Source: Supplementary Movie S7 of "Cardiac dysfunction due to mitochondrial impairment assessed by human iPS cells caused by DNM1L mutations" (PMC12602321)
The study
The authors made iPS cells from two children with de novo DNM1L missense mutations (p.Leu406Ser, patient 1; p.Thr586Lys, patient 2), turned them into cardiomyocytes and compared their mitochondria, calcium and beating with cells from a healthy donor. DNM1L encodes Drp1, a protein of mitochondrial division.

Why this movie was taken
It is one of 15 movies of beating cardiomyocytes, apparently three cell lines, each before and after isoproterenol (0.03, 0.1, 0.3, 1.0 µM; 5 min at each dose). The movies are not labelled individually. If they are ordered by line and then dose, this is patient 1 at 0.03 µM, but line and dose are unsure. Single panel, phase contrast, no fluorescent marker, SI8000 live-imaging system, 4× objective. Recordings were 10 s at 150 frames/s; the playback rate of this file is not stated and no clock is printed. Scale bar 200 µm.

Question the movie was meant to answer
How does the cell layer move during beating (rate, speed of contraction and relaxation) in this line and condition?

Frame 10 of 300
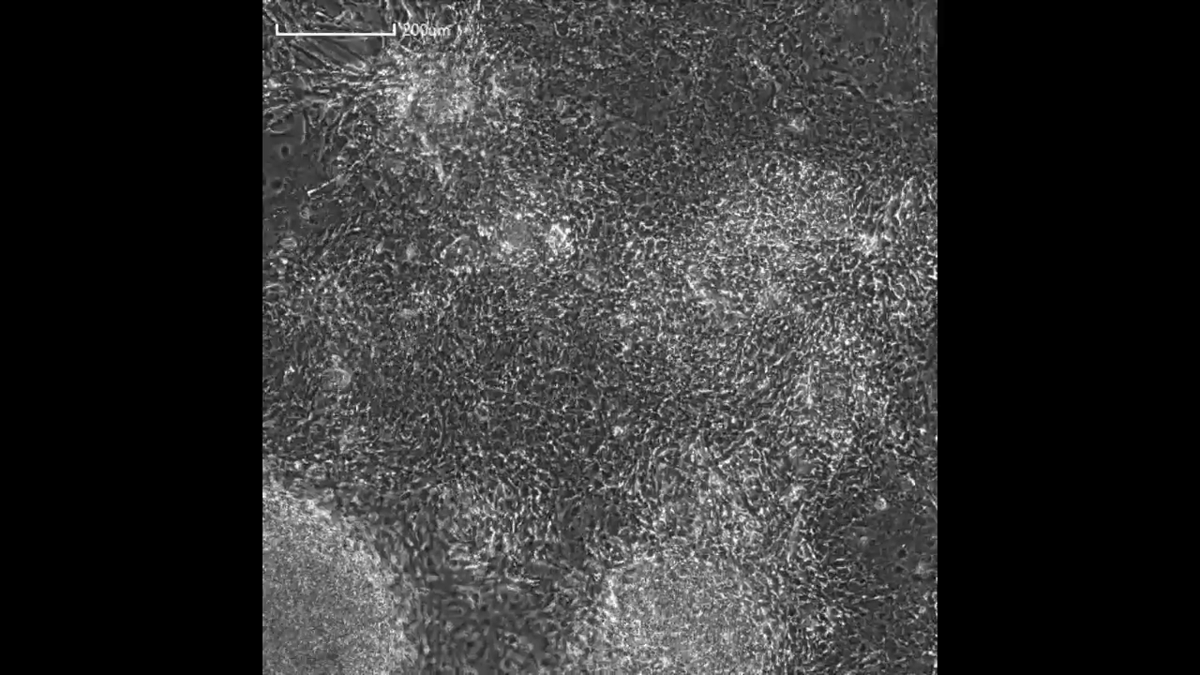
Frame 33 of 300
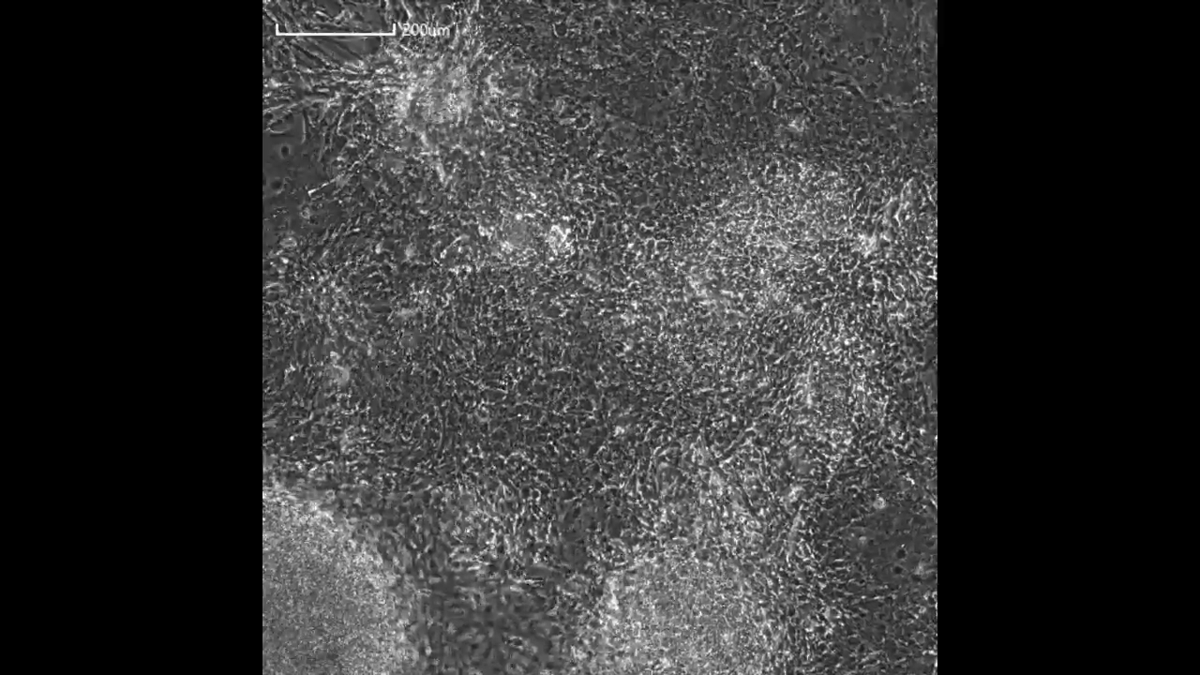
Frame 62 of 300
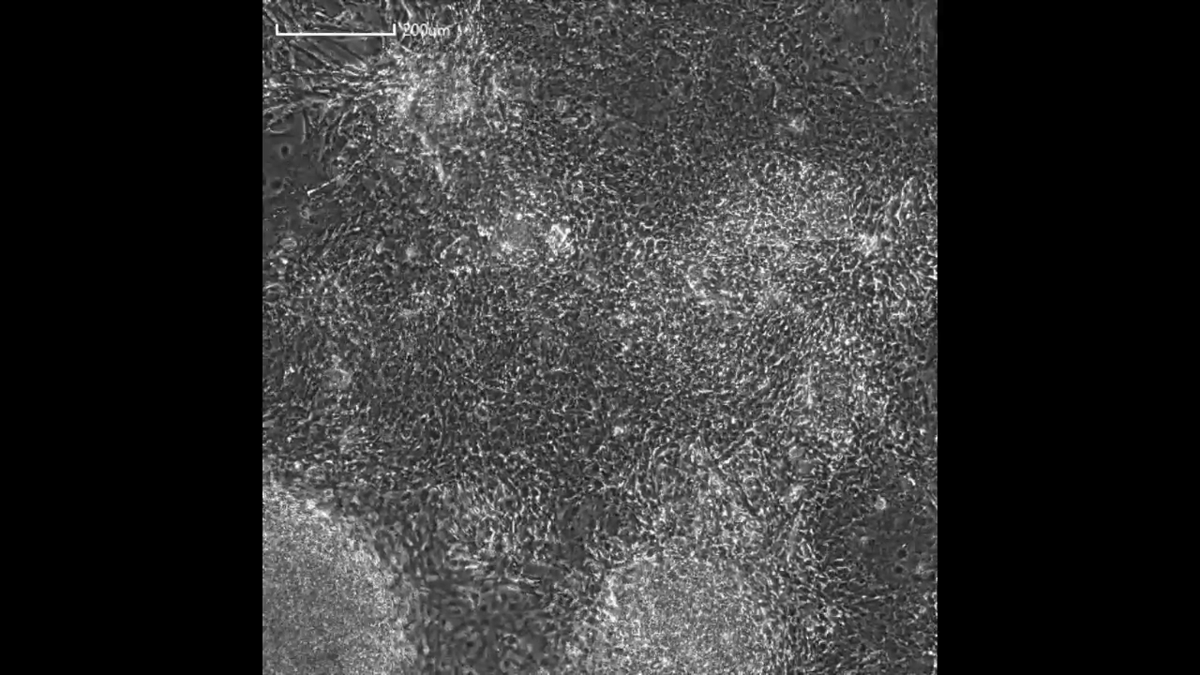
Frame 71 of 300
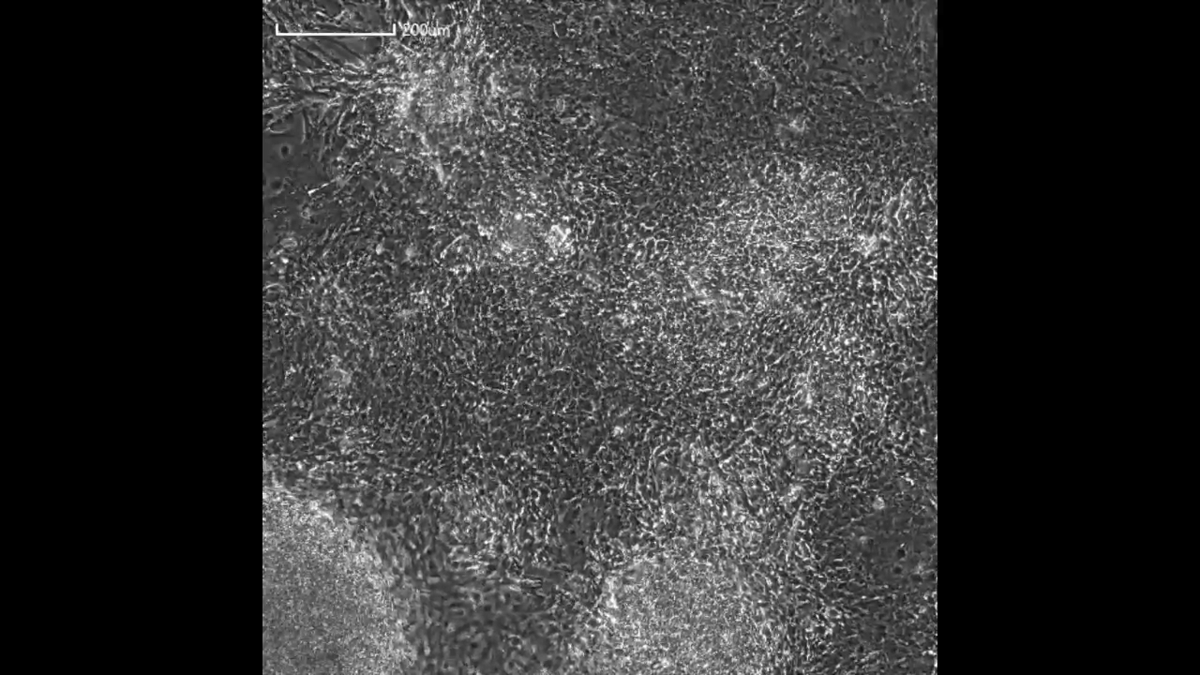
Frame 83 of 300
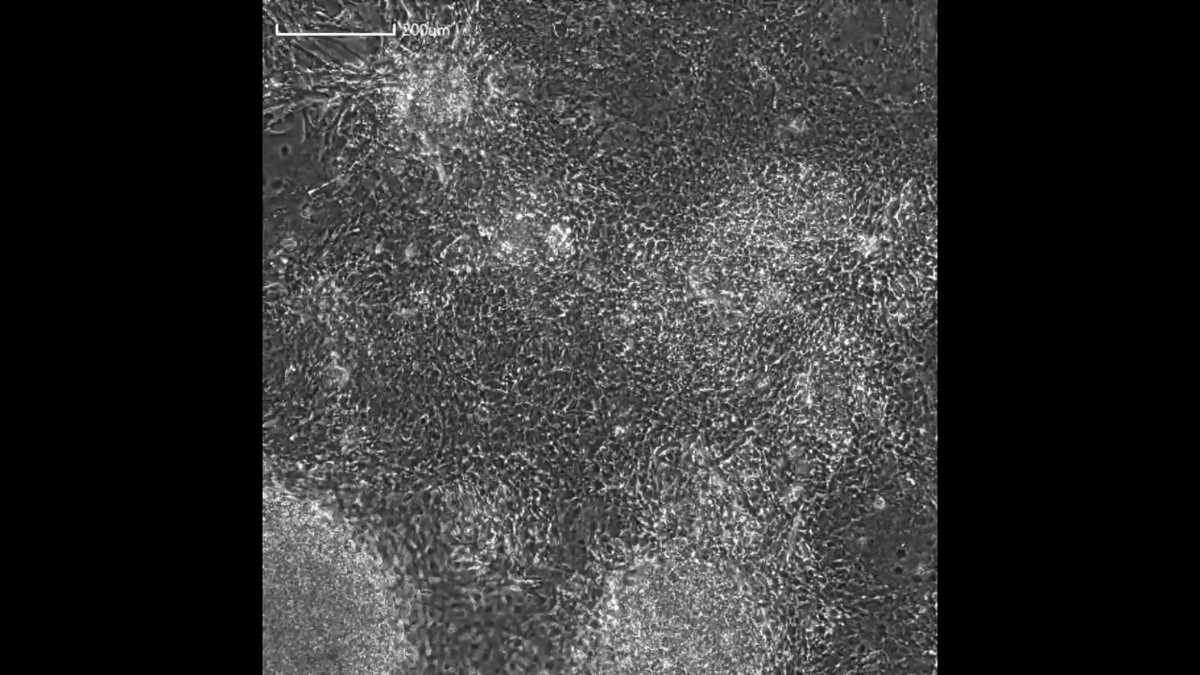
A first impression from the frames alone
After scaling for amplitude, only relaxation looks slow; shortening does not. Measurements in the notes give a mean peak displacement of 2.3 µm, shortening at 25–31 µm/s and relaxation at 10–12 µm/s. The presumed control field (S1, S2) gives 3.5 µm, 34–37 µm/s and 33–37 µm/s. Dividing speed by amplitude gives shortening of about 11–13 per s here against about 10–11 per s there, and relaxation of about 4.3–5.2 per s against about 9.4–10.6 per s. The slower shortening is therefore explained by smaller excursion, while relaxation is about twice as slow even for its size. This points to calcium removal, action-potential duration or cross-bridge detachment rather than a general loss of contractile speed. Limited ATP for SERCA is one possible route from mutant Drp1, but the movie does not show it. Line and dose are unlabelled and time assumes that 300 frames span 10 s.

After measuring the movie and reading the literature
One patient's heart cells let go slowly
In one filmed culture from one patient, heart cells shorten about as fast for their size as control cells but relax about a third more slowly; most of that gap is gone in the same culture when it beats faster with isoproterenol, and one culture from a second patient does not show it in peak relaxation speed.

Not tested, and needed for any cause: pacing at equal rate, calcium and voltage in the same cells, isogenic controls, more wells. Every movie here is one field per line.

Heart muscle cells in Movie S7 shorten quickly and let go slowly. Field-mean excursion is 2.66 µm with peak speeds of 35 (shortening) and 18 µm/s (relaxation); control is about 3.6 µm, 39 and 37-38 µm/s. Divided by excursion, relaxation is below all 15 control beats in 6 of 6 S7 beats and 4 of 4 S6 beats (6.4-6.9 vs 9.6-10.7 per s). The first reader had the direction right; the deficit is about a third, not a half.

Small excursion alone does not explain it: median relaxation is lower in 6 of 6 matched amplitude bins, strongly above 2 µm and weakly below, where quartiles overlap. The beat is also wider (314 vs 182-201 ms). "Shortening is normal" is weaker, because 30 frames/s blunts the fastest movement; halving the rate lowers it strongly.

Labels are plausible: S6 and S7 share a field and match patient 1's published rates. At 81-82 bpm with more isoproterenol (S8, and a folder inferred to be S10) normalised relaxation is 10-11 per s and decay 76-82 ms, close to control at 49-53 bpm. That goes against a fixed defect. It is not full recovery: relaxation relative to shortening stays at about 0.6, and strongly moving regions stay slightly slow. Healthy sheets are reported to shorten their contraction-relaxation time with pacing and with isoproterenol, so rate and drug may account for much of the change.

Slow rate alone seems insufficient: patient 2 at 18 and 51 bpm has normalised peak relaxation of 12-13 per s. One measure disagrees: at 18 bpm (2 beats, folder inferred to be S11) its decay time is 102 ms, between control and patient 1. Published averages support a difference between patients: relaxation/contraction speed before drug 0.80 control, 0.58 patient 1, 1.04 patient 2, as do the authors' example traces.

The paper proposes ATP-limited SERCA2a. Calcium decay is longer in both patients, longest in patient 2, whose peak relaxation for its size is not slow. A shared route therefore does not by itself explain the motion, but calcium was paced and motion was not. Field-potential duration did not differ significantly.

The observation is real, largely visible in the paper's own Fig. 5 and Fig. S5, and its mechanism is open.

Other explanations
1. Beat rate and isoproterenol: part very likely; whole effect about 30%. For: S7 at 35 bpm vs controls at 49-53; gap mostly closes in S8 and S10. Against: patient 2 at 18 bpm relaxes at 11.9 per s. Test needed and missing: pacing at equal rate, or a control movie near 80 or 35 bpm; rate and drug change together.
2. ATP shortage for SERCA shared by both mutants: about 15% as main cause. For: T50 longer in both lines and with mitochondrial inhibitors; S11 decay time (102 ms) is longer than control. Against: normalised peak relaxation not slow in 2 of 2 patient 2 movies. Test missing here: ATP or SERCA manipulation with motion.
3. Longer action potential: about 30% as contributor. For: wider beat; highest mean corrected field-potential duration in patient 1 (224 vs 195 ms). Against: not significant, n=6 wells, rate-corrected. Uncorrected values not given.
4. Tissue geometry, stiffness, or line background: about 25% as contributor. For: one field, gap largest in high-excursion regions, control not isogenic. Against geometry alone: Fig. 5 averages.
5. Encoding or tracking: below 5%. Against: repeated beats, synthetic shifts, Fig. S5.
6. Smaller excursion alone: below 5%. Against: matched bins, though weakly below 2 µm.

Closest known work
Nearest is the source, PMC12602321 (opened): same movies; slower relaxation and contraction, longer T50. Left as new: scaling by amplitude, amplitude-matched regions, beat width, and that in peak relaxation relative to size or contraction the slowing is seen in patient 1 and not patient 2.
PMC7511828 (opened, passages): healthy hiPSC-cardiomyocyte sheets by motion vectors; contraction-relaxation duration and field-potential duration shorten with pacing rate and with isoproterenol. Same: rate- and drug-dependent beat duration, which can account for S6/S7 versus S8/S10. Differs: no DNM1L, no patient comparison.
Seen as abstracts only, leads: PMC6335568 (sarcomere mutants, prolonged relaxation without calcium change), PMC5783844 (SCO2 patients), PMC12376582 (STX12, mitochondria and SERCA).

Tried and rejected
Amplitude as sole cause (6 of 6 bins against, two with overlapping quartiles). Keyframe and held-frame artefacts. Short window hiding slow tails (same 21-frame window: S7 124 ms, S1 66 ms). A fixed, rate-independent defect (S8, S10). One pattern common to both mutant lines (S12, S11), except that S11's 80-20% decay time, 102 ms with quartiles 67-159, is itself longer than control. Tracking runs 11 and 12 timed out and were rerun. S8's reference frames left a 0.6 µm offset in its field mean; the regional values subtract the pre-beat baseline.

